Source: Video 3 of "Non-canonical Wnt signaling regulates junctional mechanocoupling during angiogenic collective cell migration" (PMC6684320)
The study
The authors scratch-wound monolayers of human umbilical vein endothelial cells (HUVECs), and also examine mouse retinas, to test what non-canonical Wnt signalling does in collective cell polarity and migration.

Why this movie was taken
It is the control (siControl, non-targeting siRNA) for a comparison with WNT5a-depleted cells. HUVECs carry Cdc42-2G, a FRET sensor of active Cdc42, delivered by lentivirus; transduced and non-transduced cells may be mixed. One panel, at the leading edge of a wounded monolayer: the ratiometric FRET signal (blue colour scale, reporting Cdc42 activity) is laid over the acceptor fluorescence (gray, showing where the sensor is). Widefield microscope, 63x oil objective. Photobleaching was not corrected, so overall loss of signal with time may be bleaching. Images were taken every 1 s for 5 min, but the file has only 58 frames, so the real time per frame is unsure. No clock or scale bar is visible.

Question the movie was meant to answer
Where in the cells, and when, does Cdc42 activity change during migration?

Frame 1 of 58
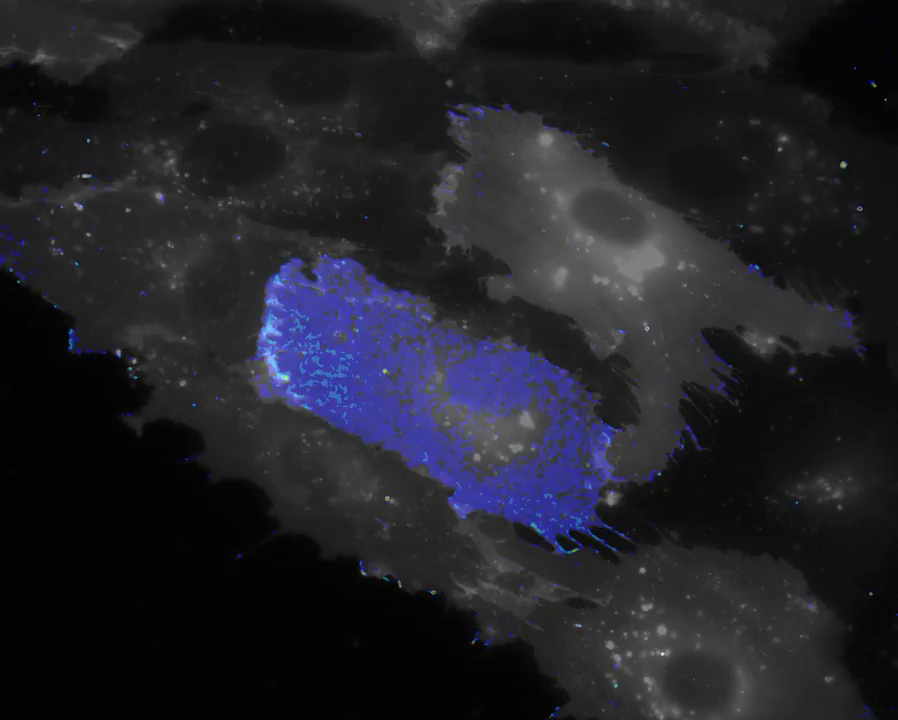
These are endothelial cells at the edge of a scratched HUVEC monolayer, where the lost neighbours leave open space to migrate into while the remaining cells stay joined through junctions. In migrating cells generally, Cdc42 cycles between GDP-bound (off) and GTP-bound (on) states; active Cdc42 helps set the front-rear axis and drives actin assembly through effectors such as N-WASP and formins. The Cdc42-2G ratio reports where that switch is on, and this control shows the pattern when WNT5a is present.

One elongated cell, nearly 100 µm long and separated from the open wound by a thin, spread neighbour, carries most of the displayed activity. Its Cdc42 is already unevenly active: the ratio is highest along its broad end, in a band at the margin and a patchy zone just behind it, while the nucleus lies nearer the opposite end. The broad end abuts another wound-edge cell, so it is probably the front of a follower facing its leader, which would explain why it points more along the wound edge than straight into it. Sensor is itself concentrated in the marginal band, as in folded or overlapping membrane, so brightness adds to the ratio there. Thin fibres at the other end also read high, perhaps filopodia or retraction fibres, but ratios in such thin structures are noisy.

The neighbours contain sensor yet show ratio signal only in specks at their margins, so their activity is probably lower or below the display threshold. A single frame cannot show who is moving.

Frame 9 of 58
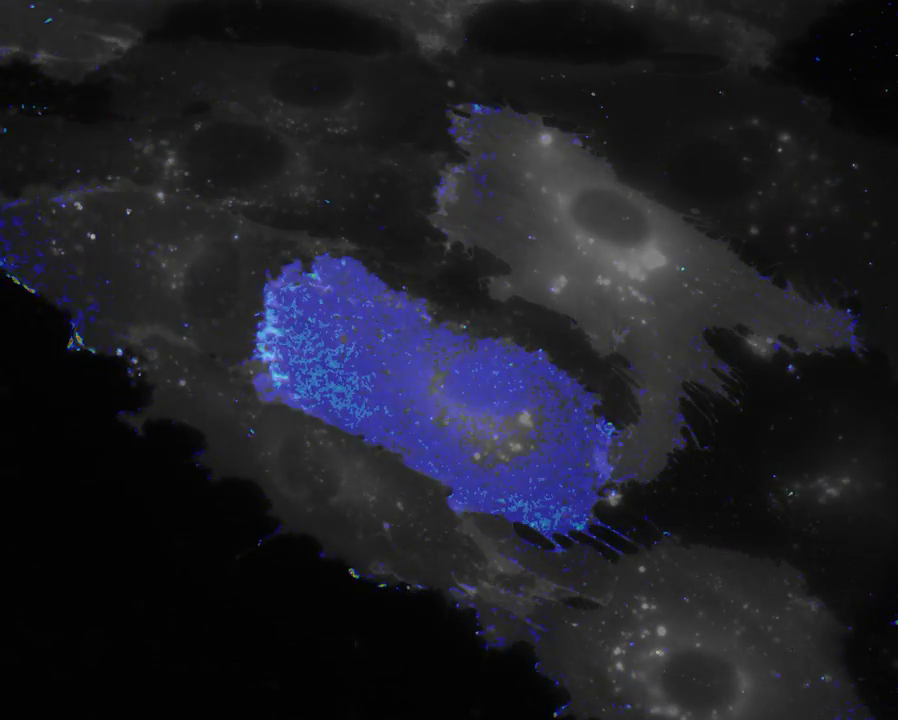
The polarised cell's displayed Cdc42 activity surges and starts to fall back while its broad end stays in place. The patch behind the broad margin expands several-fold by about frames 5–6 and has shrunk by almost half from that peak at frame 9. A second, weaker patch at the opposite end, at the base of the thin fibres, rises and falls on the same schedule, as does the marginal band, though less steeply. The broad end stays dominant throughout, so the cell has a main zone and a minor one.

The nucleus and the cytoplasm around it fill in at the same time. A rise this synchronous across the cell more likely has a shared cause, such as unequal bleaching of donor and acceptor or a focus change near the display threshold, than simultaneous GEF activation at both ends; a real pulse is not excluded. What the cell does maintain is the difference between its ends.

The edge between the fibres at the opposite end draws back by well under a micrometre, too little yet to call a rear. At the wound edge, a leader cell throws up a brief curled rim of membrane whose thin lip reads high around frame 4. This looks like a free-edge ruffle, and its ratio is uncertain because the lip is thin.

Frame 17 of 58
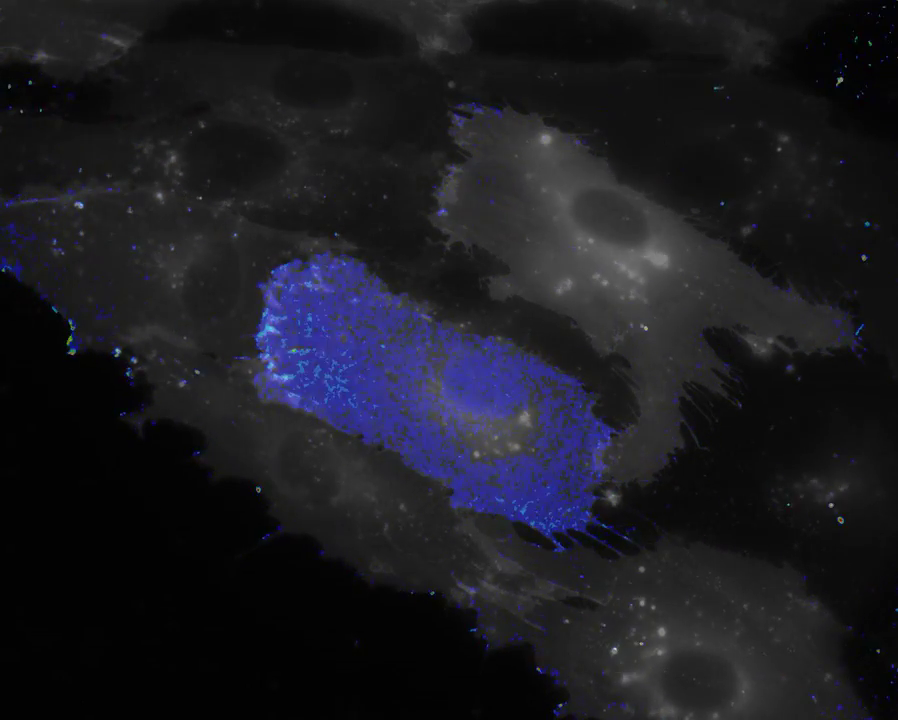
The polarised cell reshapes its broad end by closing a deep notch beside the broad margin, so separate lobes merge into one smooth front. The notch narrows and is gone by about frame 17, as expected if lamellae on either side spread together; the movie cannot show whether actin assembly or a fold of membrane filled it. At the opposite end the edge between the fibres slips back by about half a micrometre.

Active Cdc42 stays highest at the broad margin while the zones elsewhere shrink. The patch behind that margin falls steadily to scattered islands, and the weaker patch at the opposite end dwindles with it. The marginal band resolves into short streaks running inward from the contact with the leader. Sensor is concentrated in these streaks, which suggests small ruffles, folds or junctional fingers; microspikes are possible too.

Gaps also reopen across the cell body, reversing the earlier rise, and the neighbours' marginal specks thin out, so bleaching or focus probably accounts for at least part of the fall. Real GAP-driven inactivation in the patch is possible but unproven; the margin's lead over the interior is the firmer finding.

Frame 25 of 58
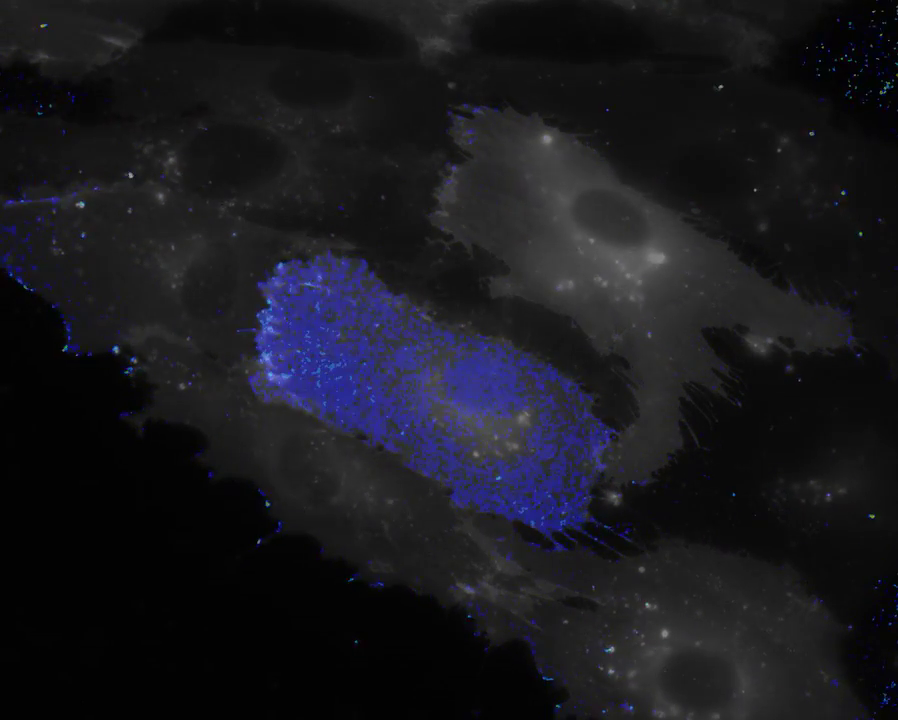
The polarised cell begins to pull in its rear: the edge between the thin fibres withdraws by almost 1 µm toward the nucleus, and the fibres lengthen as it leaves them behind. That identifies most of them as retraction fibres, still anchored beyond the edge while the cell body pulls away. The nucleus also starts to shift toward the broad end, by a few tenths of a micrometre, while the nuclei of the neighbours beside it stay put. This end is therefore the rear, and the broad, Cdc42-active end is the front.

Active Cdc42 remains highest at that front, where short streaks persist while the zone behind them fades from islands to fine specks. The fall is gradual with some flicker, and the weaker patch at the rear is almost gone, so its disappearance accompanies retraction without proving that Cdc42 inactivation causes it.

Gaps open across the cytoplasm at the same time, especially around the perinuclear vesicles, and noise specks multiply outside the bright cells. The acceptor itself has dimmed by about a quarter since the start, in this cell and its bright neighbour alike, so bleaching probably explains much of the interior loss. The margin's survival fits continued GTP loading there, although ratios at thin edges remain less certain.

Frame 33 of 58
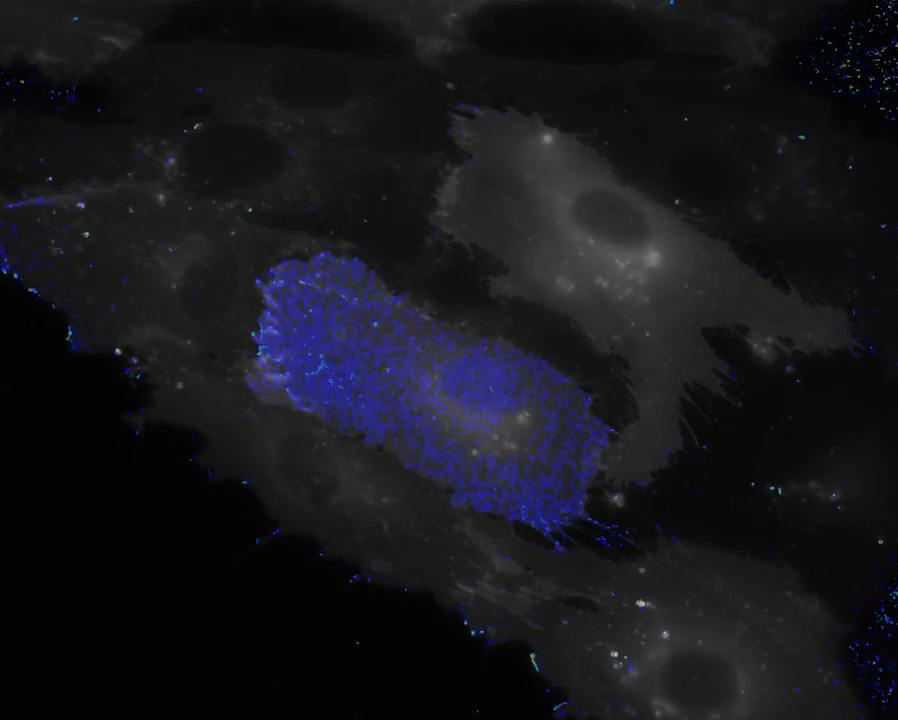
The polarised cell moves at both ends in this interval. Its rear keeps withdrawing, by about another micrometre, and the corner nearest the bright neighbour peels away from it and opens a wider gap crossed by lengthening retraction fibres. At the front, the flat lip at the corner nearest the wound spreads about 1.4 µm over or under the leader cell, while the rest of the broad margin only wavers. The nucleus follows by a few tenths of a micrometre. The pairing of rear release with a spreading front fits slow, adhesion-limited crawling, with rear contraction by actomyosin a likely but unseen cause.

The Cdc42 axis is unchanged and agrees with this direction. Activity stays highest just inside the broad margin, where the inward streaks persist while their brightest points flicker. Sensor is concentrated in several streaks, so some of what I called high-ratio signal may be brightness showing through the overlay. The spreading lip itself shows little ratio signal. A thin line just inside the same end becomes longer and clearer, possibly a ruffle or membrane fold.

Behind the margin, the former patch survives only as specks that come and go, with a small cluster at the end no larger than earlier flicker, so I would not call it reactivation. Gaps in the cytoplasm widen slightly, consistent with bleaching.

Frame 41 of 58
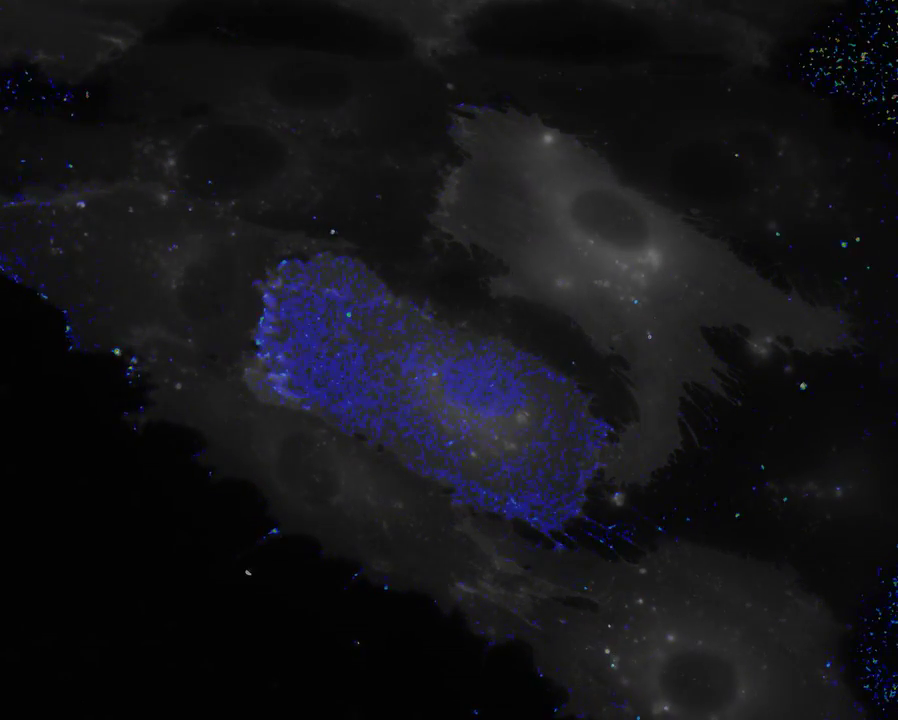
The polarised cell slows but does not stop: its rear edge creeps inward by a few tenths of a micrometre, the front lip nearest the wound and the margin beside it spread slightly further, and the nucleus drifts the same way. The retraction fibres stay stretched across the gap behind the rear. Movement toward the Cdc42-rich end continues in small steps.

Displayed activity thins through most of the cell meanwhile. The specks behind the broad margin become sparse, and gaps widen most around the nucleus and through the rear half. The streaks at the margin stay in place with flickering bright points, so the front remains the most active site, though one corner of it loses coverage. The thin line just inside that end dims but can still be traced, so it is a fairly lasting fold or ruffle rather than a flash of activity.

The nucleus stands out as an oval that stays above threshold while the surrounding cytoplasm drops out. Active Cdc42 acts mainly at membranes, so this probably reflects sensor above and below the nucleus and a lower ratio around the vesicle-rich perinuclear region, rather than nuclear activation. With the shared fading, it argues for bleaching near a display threshold more than GAP-driven inactivation, though a modest real decline remains possible.

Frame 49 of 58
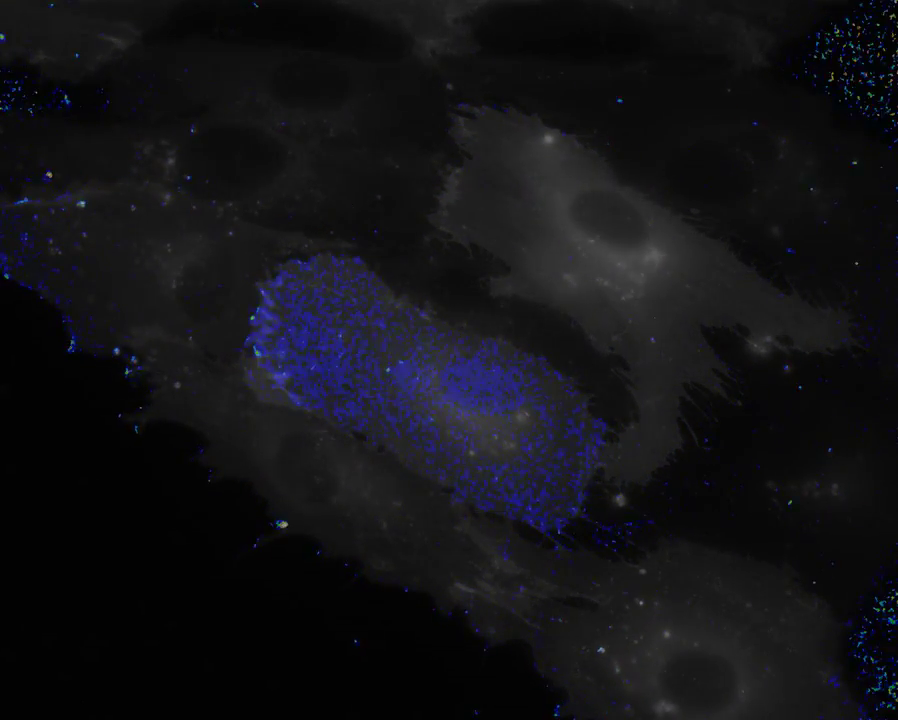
The polarised cell pushes the middle of its broad margin outward by about 1–2.5 µm, the clearest advance yet by its Cdc42-active front. The streaked middle moves mostly in the later part of the interval, pressing toward the leader cell, while the lip nearest the wound holds. The nucleus follows by roughly a quarter of a micrometre and the rear edge draws in by about as much, while the nuclei of neighbours next to it stay put. Front extension, nuclear drift and rear withdrawal now all point the same way, so the cell is crawling slowly and not merely ruffling.

Small high-ratio points sit on the advancing rim, where active Cdc42 could drive actin assembly through N-WASP or formins, but thin edges are noisy and similar points flickered before. There is no matching rise across the zone behind the front, so the push does not need a visible burst of Cdc42 activity.

Coverage keeps thinning in the rear half and around the perinuclear vesicles, and the retraction fibres break into specks as their signal weakens. The zone behind the front stays denser than the rear cytoplasm, so the front-rear difference survives the probable bleaching. The nucleus remains above threshold, as before.

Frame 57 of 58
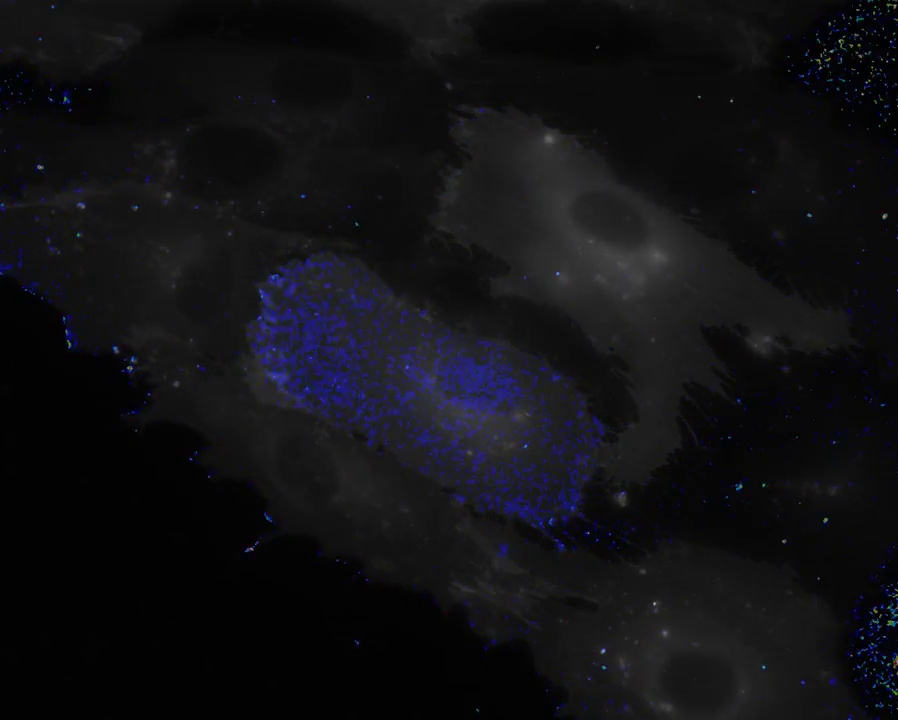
The polarised cell holds most of the ground its front gained: parts of the broad margin edge forward, others fall back, and the middle on the whole stalls. Fine spikes on the rim flicker in and out, reading high for a frame or so, as expected of short-lived filopodia or of noise at thin edges. Behind the front, the nucleus keeps drifting toward the broad end by almost half a micrometre, and the rear edge draws in slightly, so the cell body is still catching up with its front. The retraction fibres brighten only briefly.

Coverage keeps thinning across the cell, including one corner of the broad end, and the inward streaks stay in place but dimmer. The sensor's own fluorescence drops about a tenth over this interval, in this cell and the bright neighbour alike, and is down by about half since the start. That shared loss favours bleaching over a wave of GAP-driven inactivation. The nucleus still stands out, so remaining coverage is a poor guide to absolute activity.

What survives is a relative bias of Cdc42 activity toward the broad end, the end the cell has been moving toward.

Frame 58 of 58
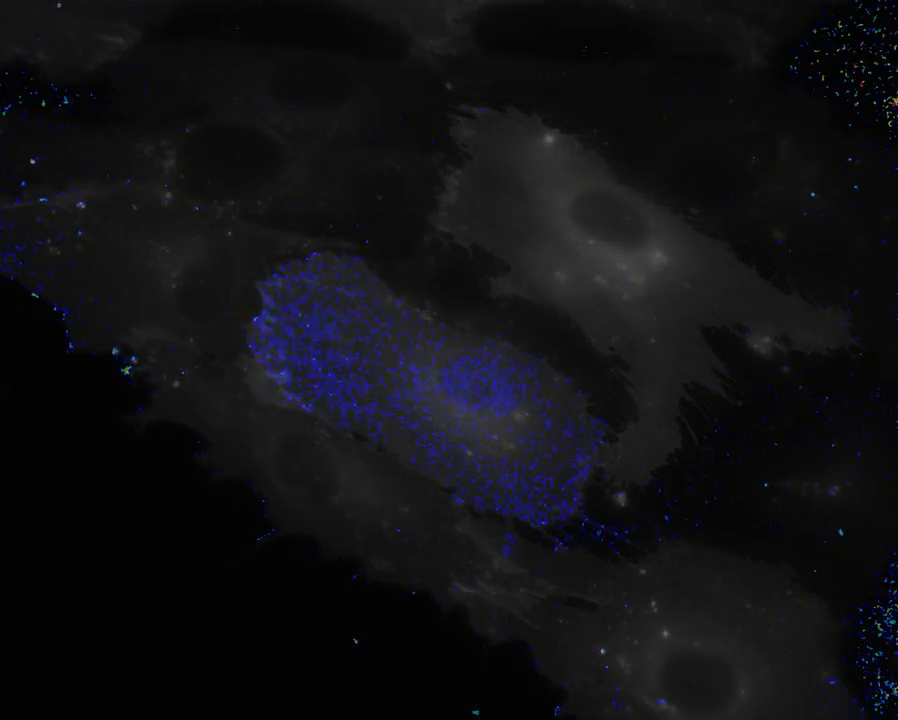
The polarised cell does not visibly change in this last single-frame step: its outline, the inward streaks at the broad margin and the nucleus all stay put. Individual ratio specks reshuffle almost completely across the cytoplasm and among the retraction fibres, so they are probably noise near the display threshold rather than discrete sites of Cdc42 switching. Only patterns that outlast this reshuffling deserve a biological reading.

One that does is the denser activity at the broad end, though the opposite corner is also well speckled and the final bias is modest. Another is the cell's slow crawl: since the first frame the front has gained 1–2 µm, the nucleus has followed by about 1.5 µm and the rear has withdrawn by about 4 µm along its retraction fibres. The movie therefore supports a sustained but weakening asymmetry of active Cdc42, probably kept up by local GTP loading, in one control cell that creeps toward its more active end. It does not show that this asymmetry drives migration, and it cannot by itself show what WNT5a contributes.

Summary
Endothelial cells beside a wound can use Cdc42 as a polarity switch. GEFs load it with GTP, GAPs turn it off, and the active form recruits actin-assembly effectors. One follower cell, behind a thin wound-edge neighbour and with its broad end against another, carried most of the displayed activity. At frame 1 its Cdc42 was most active at the broad end, in a marginal band and a patch behind it. Patch, margin and rear all rose to a peak near frames 5–7, then fell; the patch was islands by frame 17 and specks by frame 25, while the margin kept short inward streaks. The cell meanwhile crept toward its broad end. Its front closed a notch by frame 17, spread a lip around frames 25–33 and pushed out its middle around frames 41–49, gaining 1–2 µm overall. Its rear withdrew about 4 µm along retraction fibres, fastest around frames 17–33, and its nucleus followed by about 1.5 µm. By frame 58 a modest ratio bias remained. Sensor fluorescence fell by half, so bleaching probably explains much of the ratio decline. The recording covers about 57 s at 1 s per frame. The donor movie of the same field has 72 distinct frames at the same spacing; if those span 5 min, this one covers about 4 min, which would make the cell's speed more usual for HUVECs.

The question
The movie answers partly. For where: Cdc42 activity is highest at the broad margin and just behind it (frames 1–17), and a weakening bias persists there (frames 33–58). This end is the front, because the margin advances while the opposite end retracts and the nucleus moves toward it; it faces a leader cell and points mostly along the wound edge. For when: the answer is weak. The early rise and later fall are shared by both ends, so bleaching and the display threshold confound them, and the real frame interval is uncertain. Neither the rear retraction nor the frontal push near frame 49 came with a clear activity rise. One cell cannot link Cdc42 causally to migration or show WNT5a's role.

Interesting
1. The broad end's lip nearest the wound contains sensor but little displayed ratio, while streaks lie just inside it (frames 33–58), and part of it had only just spread over or under the leader. Cdc42 activation may lag new membrane; in breast cancer cells and fibroblasts its activation peaks after the edge moves fastest (PMC10297213). Confidence is low, since the leader's sensor overlaps the lip and dilutes its ratio. Test with bleach-corrected TIRF FRET, edge tracking and a GTP-binding-dead sensor.

2. The bright neighbour contains ample sensor yet shows almost no above-threshold ratio throughout. Cells in one monolayer may differ in Cdc42 activity, or in sensor expression and cleavage. The difference is clear; its cause is not. Test by measuring ratio against expression in many cells, with constitutively active and inactive controls.

3. The streaks at the front are sensor-rich and run inward from the contact with a leader, and the donor channel shows them shrinking as the front advances. They could be ruffles, or the membrane folds and VE-cadherin fingers that extend from leader into follower endothelial cells and help guide them (PMC13404086). Unfolding could also supply membrane for the advance. Confidence is low without a junction marker. Test by imaging VE-cadherin, a membrane dye and actin live, then disrupting VE-cadherin.

